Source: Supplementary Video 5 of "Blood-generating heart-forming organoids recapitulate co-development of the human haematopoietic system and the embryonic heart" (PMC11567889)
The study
The authors grow organoids from human pluripotent stem cells. Cell aggregates embedded in Matrigel are steered towards heart tissue with the WNT-pathway modulators CHIR99021 and IWP2 (heart-forming organoids, HFOs). Here growth factors and cytokines used for blood differentiation are added, giving the modified version called BG-HFO. The authors then examine its tissues and function.

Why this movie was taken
It is part of the functional check of the heart muscle in BG-HFOs. One whole, live BG-HFO was loaded for 1 h with Rhod-4, a fluorescent calcium dye (brighter when calcium rises), then kept 1 h in dye-free medium. Single greyscale panel, no clock; the white bar is 500 µm. The paper describes an inner core, a myocardial layer and an outer layer in these organoids, but nothing is labelled in the frames. The line is probably hES3 NKX2.5–eGFP (not stated for this movie). Exact age, frame interval and playback speed are not given.

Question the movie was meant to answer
Does the calcium signal in the organoid change over time and, if so, where and in what spatial and temporal pattern?

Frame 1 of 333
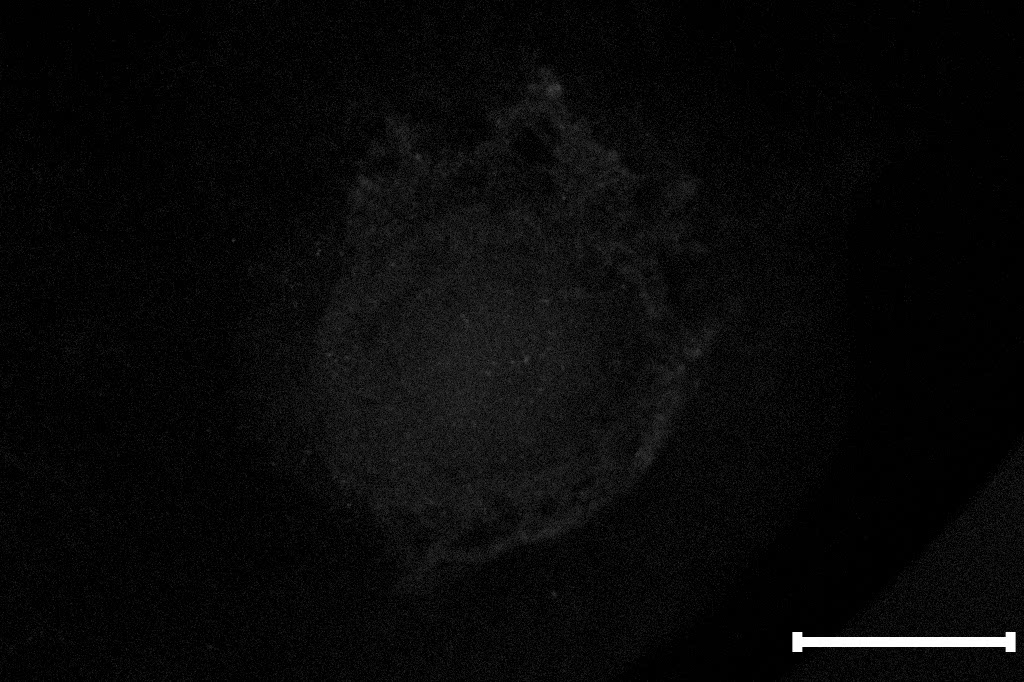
This is a living blood-generating heart-forming organoid, in which pluripotent cells have been guided to make heart muscle alongside other tissues. The brighter body, about 0.9 by 1.2 mm, consists of a glowing inner core and a wall that is probably the myocardial layer; much fainter tissue extends at least 0.3 mm beyond it and is probably the loose outer layer that covers the muscle in the parent organoids (PMC8192303). If the muscle works as in other human stem-cell-derived cardiomyocytes, cells depolarise spontaneously, current passes to neighbours through gap junctions, L-type channels admit calcium, ryanodine receptors release more from the sarcoplasmic reticulum, and SERCA helps take it back up (PMC3069979). Rhod-4 reports that cytosolic rise, so the test is whether the muscle cycles calcium, and whether its cells do so together, in a travelling wave, or independently.

At this moment one side of the wall and the ragged, cavity-containing end stand out from the tissue around them. That could mean raised calcium, or simply more cells and more dye. A single frame cannot separate rest, recovery from a beat and inactivity, and it does not show which tissue is muscle.

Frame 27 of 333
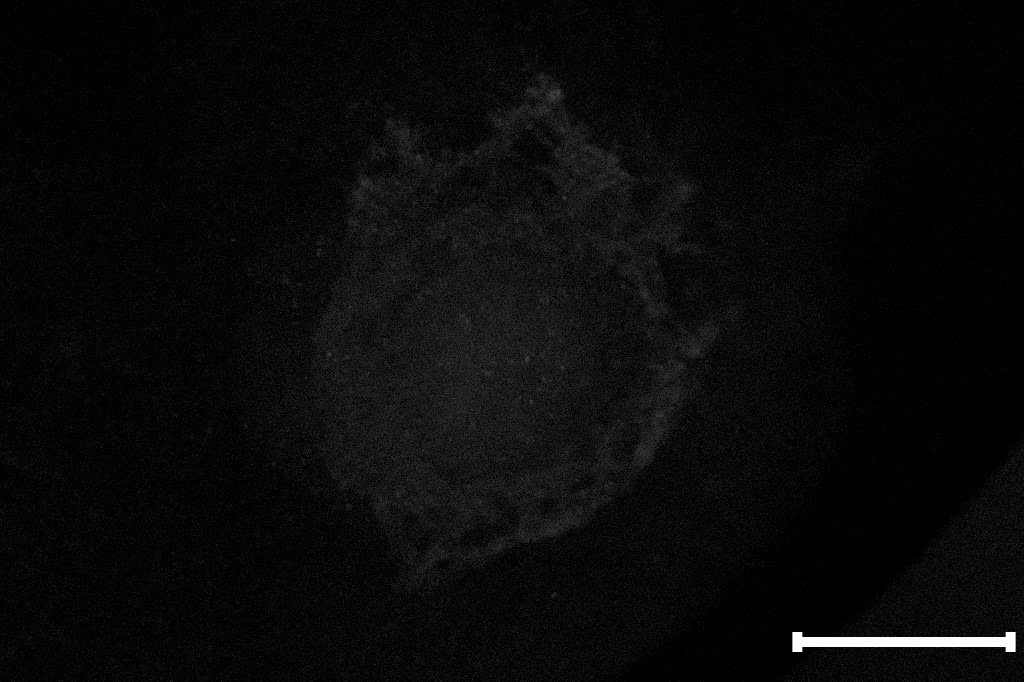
The wall around the core fires a calcium transient and contracts, the first evidence here of working heart-like muscle. Rhod-4 signal fades to a low by about frame 18, so frame 1 caught the wall still clearing calcium from an earlier transient. It starts rising at frame 21, peaks at frames 23–25 and has fallen by a third to a half at frame 27. The fast rise and slower decline fit L-type entry and ryanodine-receptor release, then gradual removal by SERCA and the sodium–calcium exchanger, though the movie does not identify these molecules.

Excitation spreads across the wall. At frame 21 the side wall opposite the bright rim has made 40% of its rise and its adjoining ragged-end flank about a quarter, while the rim is still at rest; the rim follows about one frame later, probably through gap junctions.

The wall also squeezes inward after calcium begins to rise: the ragged tip moves about 25 µm toward the core by frame 25 and the far rim about 11 µm, while the core stays in place. The core's signal rises only about 5%, probably stray light from the muscle, so the interior shows no clear cycling of its own.

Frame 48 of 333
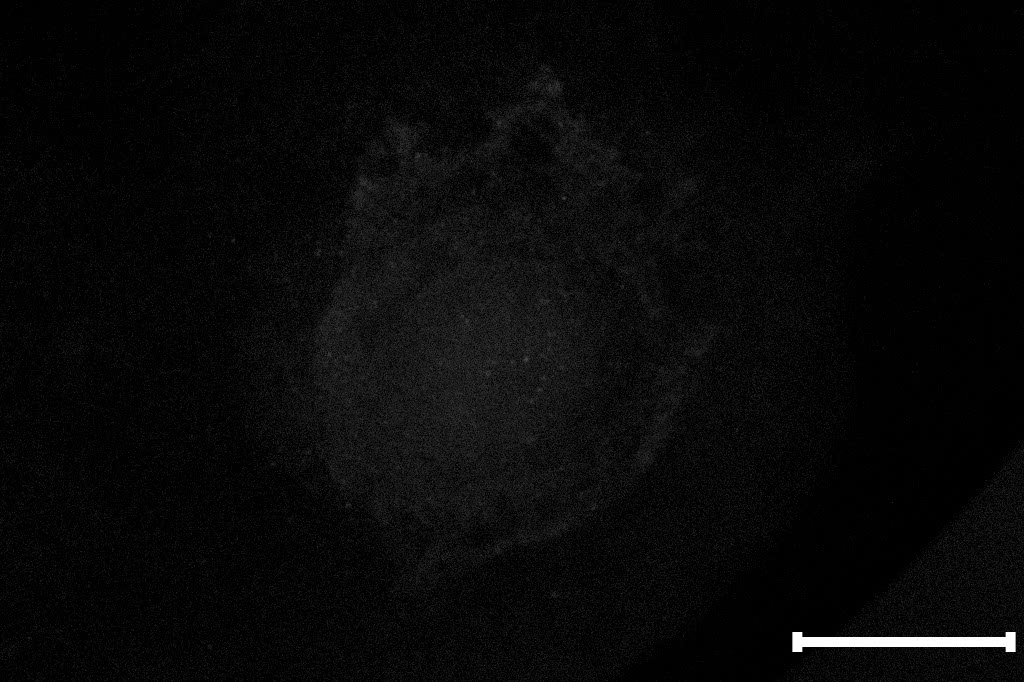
The wall relaxes, finishes clearing calcium and starts another transient, so its excitability is repeating. Rhod-4 signal in the rim and ragged end falls steeply until about frame 34, then more slowly to a low at frames 41–46, as expected if SERCA and sodium–calcium exchange remove most of the calcium early. The tip is within a few micrometres of its resting place by about frame 31, while calcium still drains. By frame 48 the signal is rising again, about 26 frames after the last upstroke. With two upstrokes seen, a regular rhythm is likely but not yet shown.

This rise is uneven: the side wall that led before has made nearly three-quarters of its rise and its adjoining ragged-end flank about half, while the opposite rim has made about a sixth. That side therefore leads for a second time, with excitation probably spreading from it through gap junctions. The tip has hardly begun to move in, so calcium release comes before contraction.

The core shows no comparable transient, strengthening the case that cycling belongs to the wall.

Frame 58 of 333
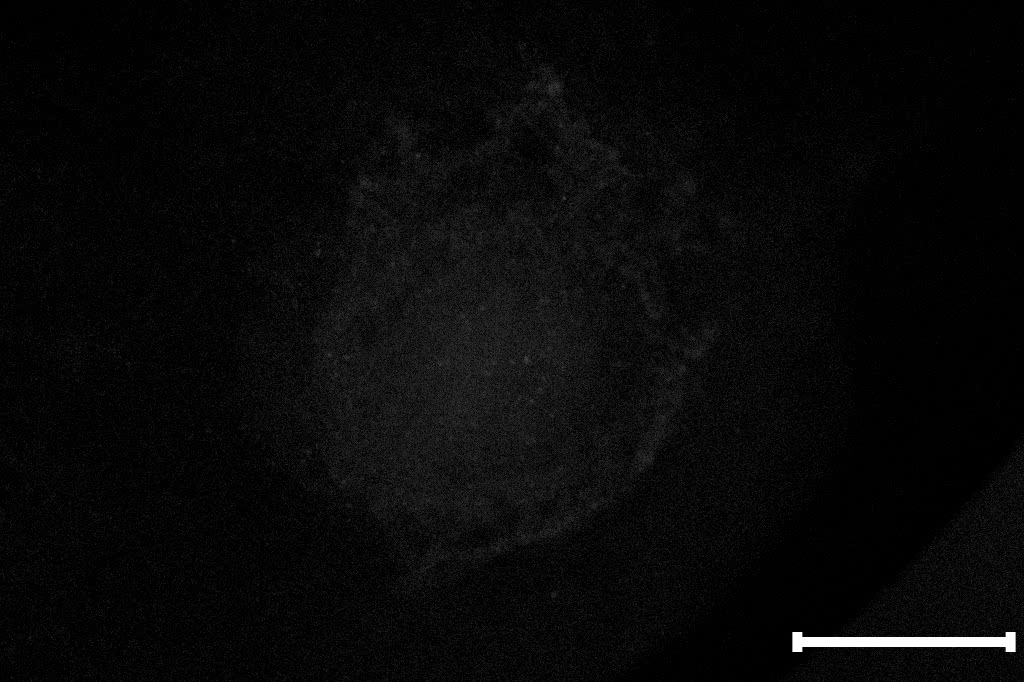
The wall completes a second full transient and its second squeeze. Rhod-4 signal peaks along the early side wall at frame 49 and in the tip, late flank and rim at frame 51, has halved by frame 55 and is about a quarter of the transient by frame 58, again a fast rise and slower clearance. The ragged tip is drawn in about 25 µm by frames 51–52 and is nearly back by frame 56, so mechanical relaxation runs ahead of the last calcium removal.

The lagging rim overtakes within about two frames and becomes one of the brightest regions, so its weak signal at frame 48 reflected delay rather than weak cells. Recovery is nearly even by frame 58. The order is therefore clearest in the upstroke, which favours excitation spreading from the early side, probably cell to cell through gap junctions.

At the peak, the active wall appears as a mesh of connected strands around dark spaces, which may be cavities or non-cycling cells. The core's diffuse glow shows no comparable transient.

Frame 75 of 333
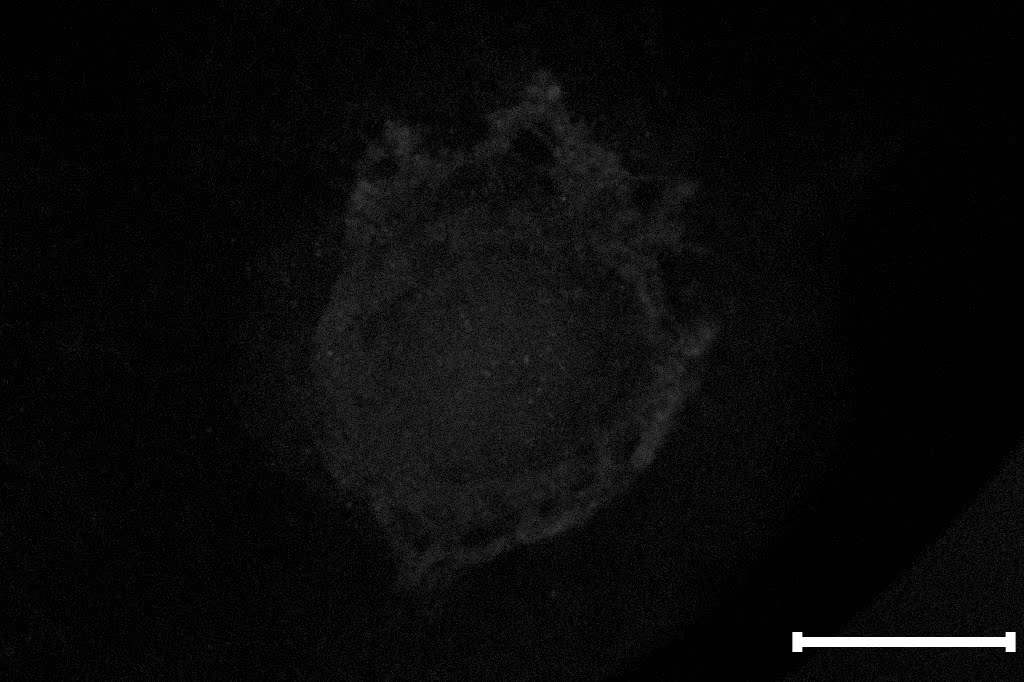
The wall fires a third transient after a long quiet phase, so its excitation now looks rhythmic. Rhod-4 signal drains evenly from the rim and ragged end until about frame 67, stays low through frame 72, then rises. Upstrokes near frames 21, 48 and 73 are about 26 frames apart, as expected if a pacemaker-like group of cardiomyocytes slowly depolarises to threshold between beats; chance firing by independent cells would be unlikely to keep this spacing.

The same side leads again. At frame 73 the early side wall has begun to rise and its ragged-end flank has barely started, while the tip, late flank and far rim are still at rest. One frame later the late regions have made about a third of their rise, and by frame 75 about 70%. Three beats with one order favour a fixed early region, with fast conduction through an electrically continuous muscle layer.

The tip has moved in about 11 µm by frame 75, so contraction again follows calcium release. The core shows no comparable rise.

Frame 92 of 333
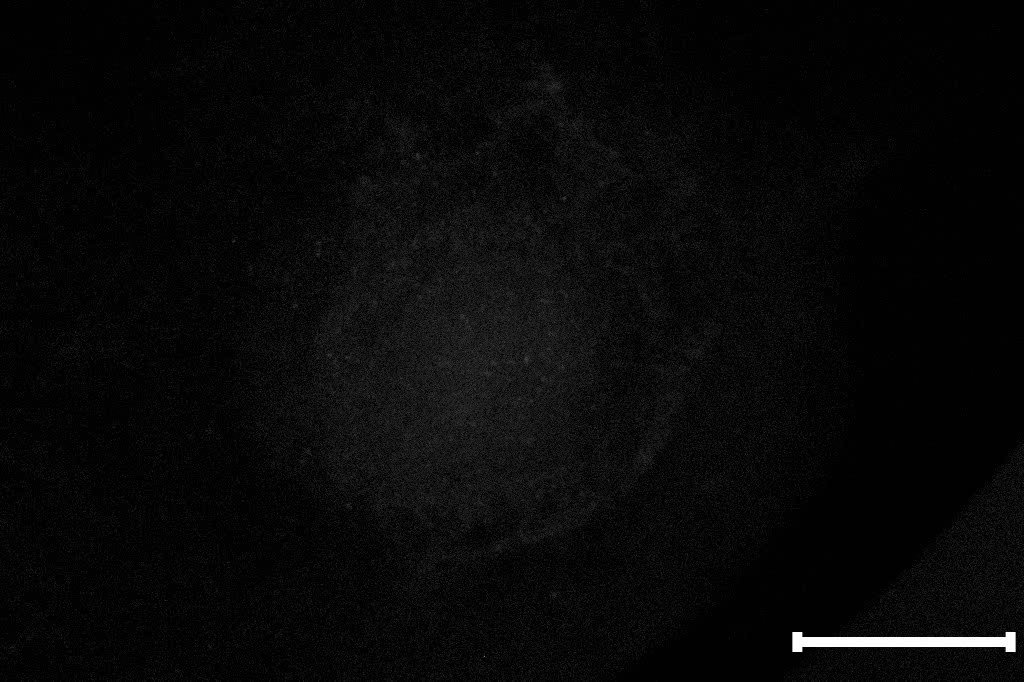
The wall completes its third transient and squeeze and returns almost to its resting calcium level, ready for another beat. Rhod-4 signal stays high through about frame 78, drops sharply by frames 81–83, then drains slowly to a low by frame 92. This repeats the earlier fast-then-slow clearance, as expected if calcium removal by SERCA and the sodium–calcium exchanger slows as cytosolic calcium approaches baseline. The ragged tip is fully drawn in at frame 77 and nearly back by frame 83, so the muscle relaxes while a tail of calcium remains. No new upstroke has begun, and at the previous spacing none is due until about frame 99.

By frame 78 the early side wall has lost about 40% of its rise while the opposite flank remains near peak and the rim is only a little lower, as expected if the late regions were excited later. By frame 92 all regions are within about a tenth of their transient of rest; the rim's faint trace is then mostly its resting brightness, from denser or better-loaded tissue.

The core's glow now outshines most of the wall, so its signal does not follow the beat in any comparable way.

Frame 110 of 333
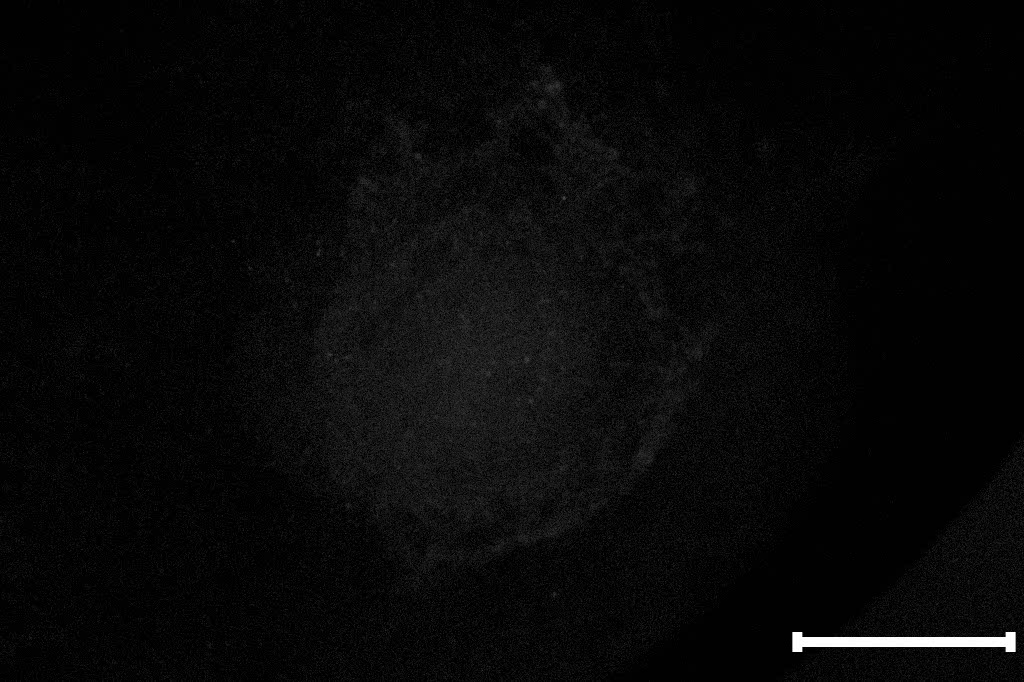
The wall fires its fourth transient when the rhythm predicted, and contracts again, strengthening the case for a self-paced muscle layer. Rhod-4 signal is near its low at frame 98, high around the whole wall by frame 101, and falling from frame 104 to about a fifth of the transient by frame 110. The spacing, about 25 frames, stays close to earlier beats, so pacemaker-like cells probably reach threshold at a nearly steady rate. No region stays silent, arguing against conduction block.

The early side leads once more: at frame 99 its wall has made two-thirds of its rise and the adjoining flank half, the tip and late flank about a quarter, and the far rim a seventh. Excitation therefore crosses in about one frame, probably through gap junctions. By frame 104 the early side and its flank are dimmer than the tip and late flank, and by frame 107 the regions have nearly converged, which fits a short activation delay better than a lasting difference in SERCA or exchanger activity.

The ragged tip is drawn inward to its furthest point at frames 102–103. The core again shows no comparable transient.

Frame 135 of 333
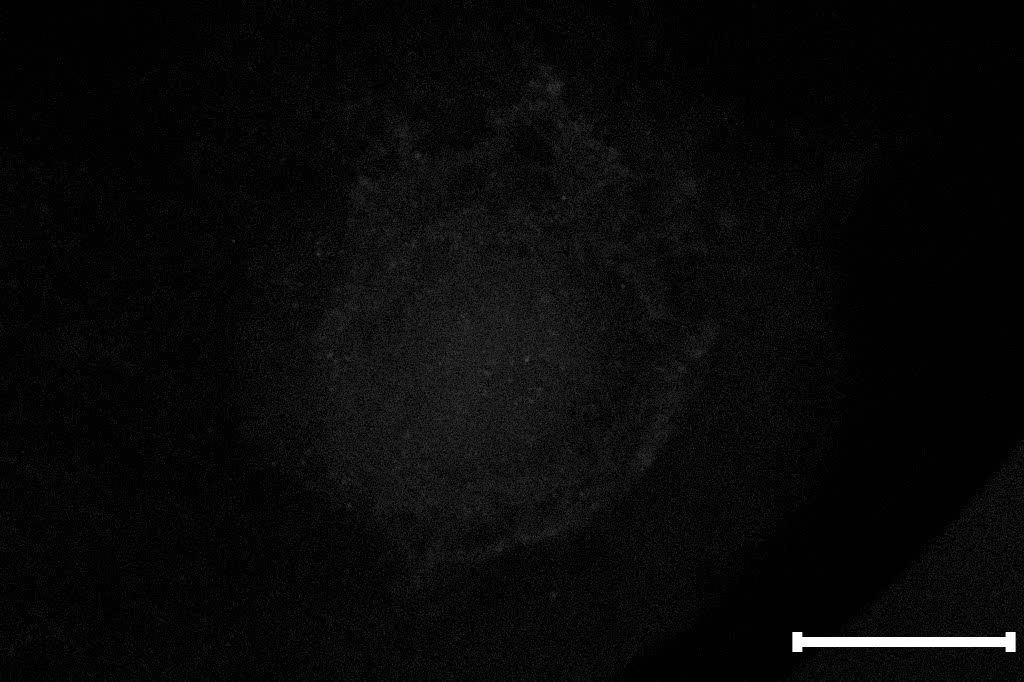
The muscle wall fires a fifth transient close to the predicted time, with its usual squeeze. Rhod-4 signal drains slowly after frame 110, reaches its low by about frame 122, peaks by frame 127 and has fallen to about a fifth of the transient by frame 135. The spacing is near 25 frames, so the pacemaker-like cells probably keep a nearly steady rate. Frames 110 and 135 catch nearly the same stage of successive beats and leave similar residues, so calcium release and clearance appear repeatable, with no sign of accumulation.

The early side starts first again: at frame 123 only its wall has risen clearly and its flank has barely begun, and the ragged tip, late flank and far rim follow about one frame later. The rise is largest in the ragged end, late side wall and rim, where signal more than doubles, and much smaller along the early side wall, at roughly a third to two-fifths above rest. Muscle there is active but may be thinner, less dye-loaded, or diluted by out-of-focus glow.

The tip is pulled in about 25 µm at frame 127. The core has no comparable transient.

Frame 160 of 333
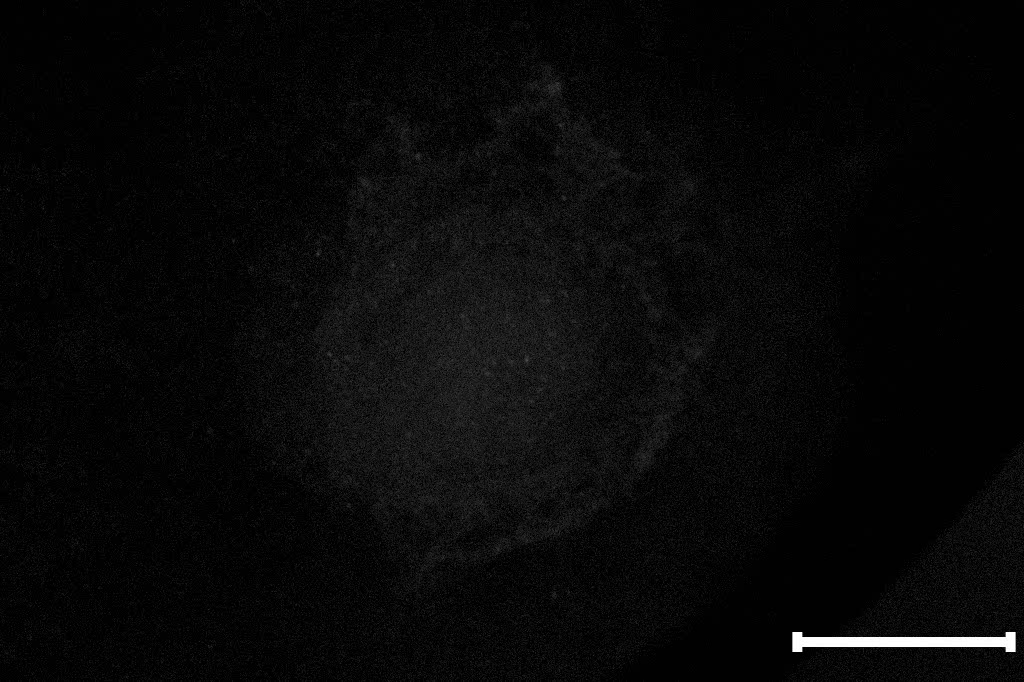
The muscle wall fires its sixth transient on schedule and is already well into recovery. Rhod-4 signal drains from frame 135 until the wall almost disappears at frame 147. At frame 149 the early side wall has made nearly three-quarters of its rise and the far rim less than a quarter; the late flank and rim peak at frame 152, when the early side is already dimming. Signal drops sharply by frame 156 and leaves about a fifth of the transient at frame 160. The interval is about 25 frames, so the pacemaking cells, if that is what sets the rhythm, show no skipped beat.

The wall sinks below the core's glow before each upstroke, which argues that the cardiomyocytes clear most of their calcium before the next release, probably refilling the sarcoplasmic reticulum through SERCA while the exchanger exports the rest. The side opposite the bright rim again rises only modestly, a repeated regional difference rather than a one-beat failure.

Contraction accompanies the beat: the ragged tip is pulled about 25 µm toward the core by frame 152, the far rim about 11 µm, then both slide back, while the core itself stays in place.

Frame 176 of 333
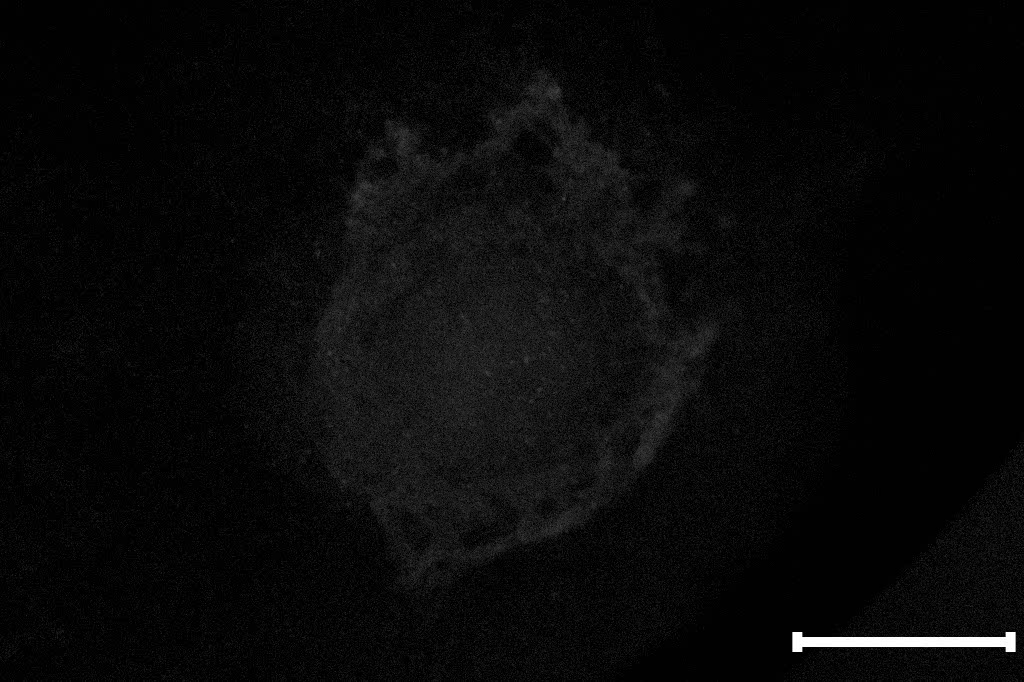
The muscle wall finishes its diastole-like pause and fires a seventh transient. Rhod-4 signal drains from the residue at frame 160 to a low by about frames 168–171 and shows no clear rise at frame 173. At frame 174 only the early side wall, opposite the bright rim, has clearly begun to rise; by frame 175 it has made four-fifths of its rise against about a third in the rim, and by frame 176 the ragged end, both side walls and the rim are all raised. Upstrokes still come about 26 frames apart, so the pacemaking remains steady, and calcium again returns to its low before the next release.

At frame 176 the responding tissue forms a continuous band from the ragged end to the far rim. The early side rises by nearly the same amount on every beat; its change is always small beside the rest of the wall, so it looks strongest here mainly because this frame catches it at its peak.

Excitation crosses the wall in about one frame, consistent with gap-junction coupling, and the ragged tip is only starting to move inward at frames 175–176. The core shows no comparable rise.

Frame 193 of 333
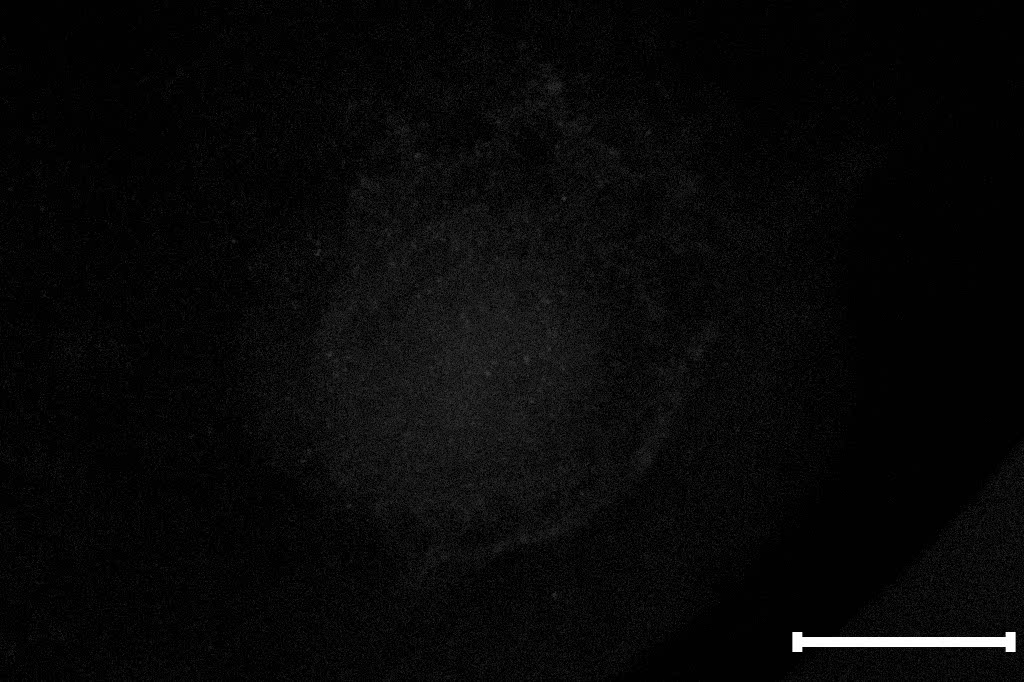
The wall completes its seventh transient, and its regions peak in sequence. At frame 176 Rhod-4 signal is at its peak along the early side wall. By frame 177 that wall has begun to dim while the adjacent flank, the tip, the opposite flank and the bright rim have brightened further; by frame 179 it has lost a third of its rise while the tip and opposite flank are still near peak. Slower SERCA or exchanger activity alone would not make the late regions rise while the early side falls, so later activation is the better explanation. Excitation probably spreads across the muscle from the early side through gap junctions, but the pacemaking site itself is not seen.

The squeeze follows the same beat: the ragged tip is drawn in about 25 µm at frame 178 and is nearly back by frame 184.

Clearance then takes the familiar course: signal drops sharply through frames 182–185 and drains slowly to near its low by frame 193. The core outlasts the wall's signal. At the established spacing, the next beat is due around frame 200.

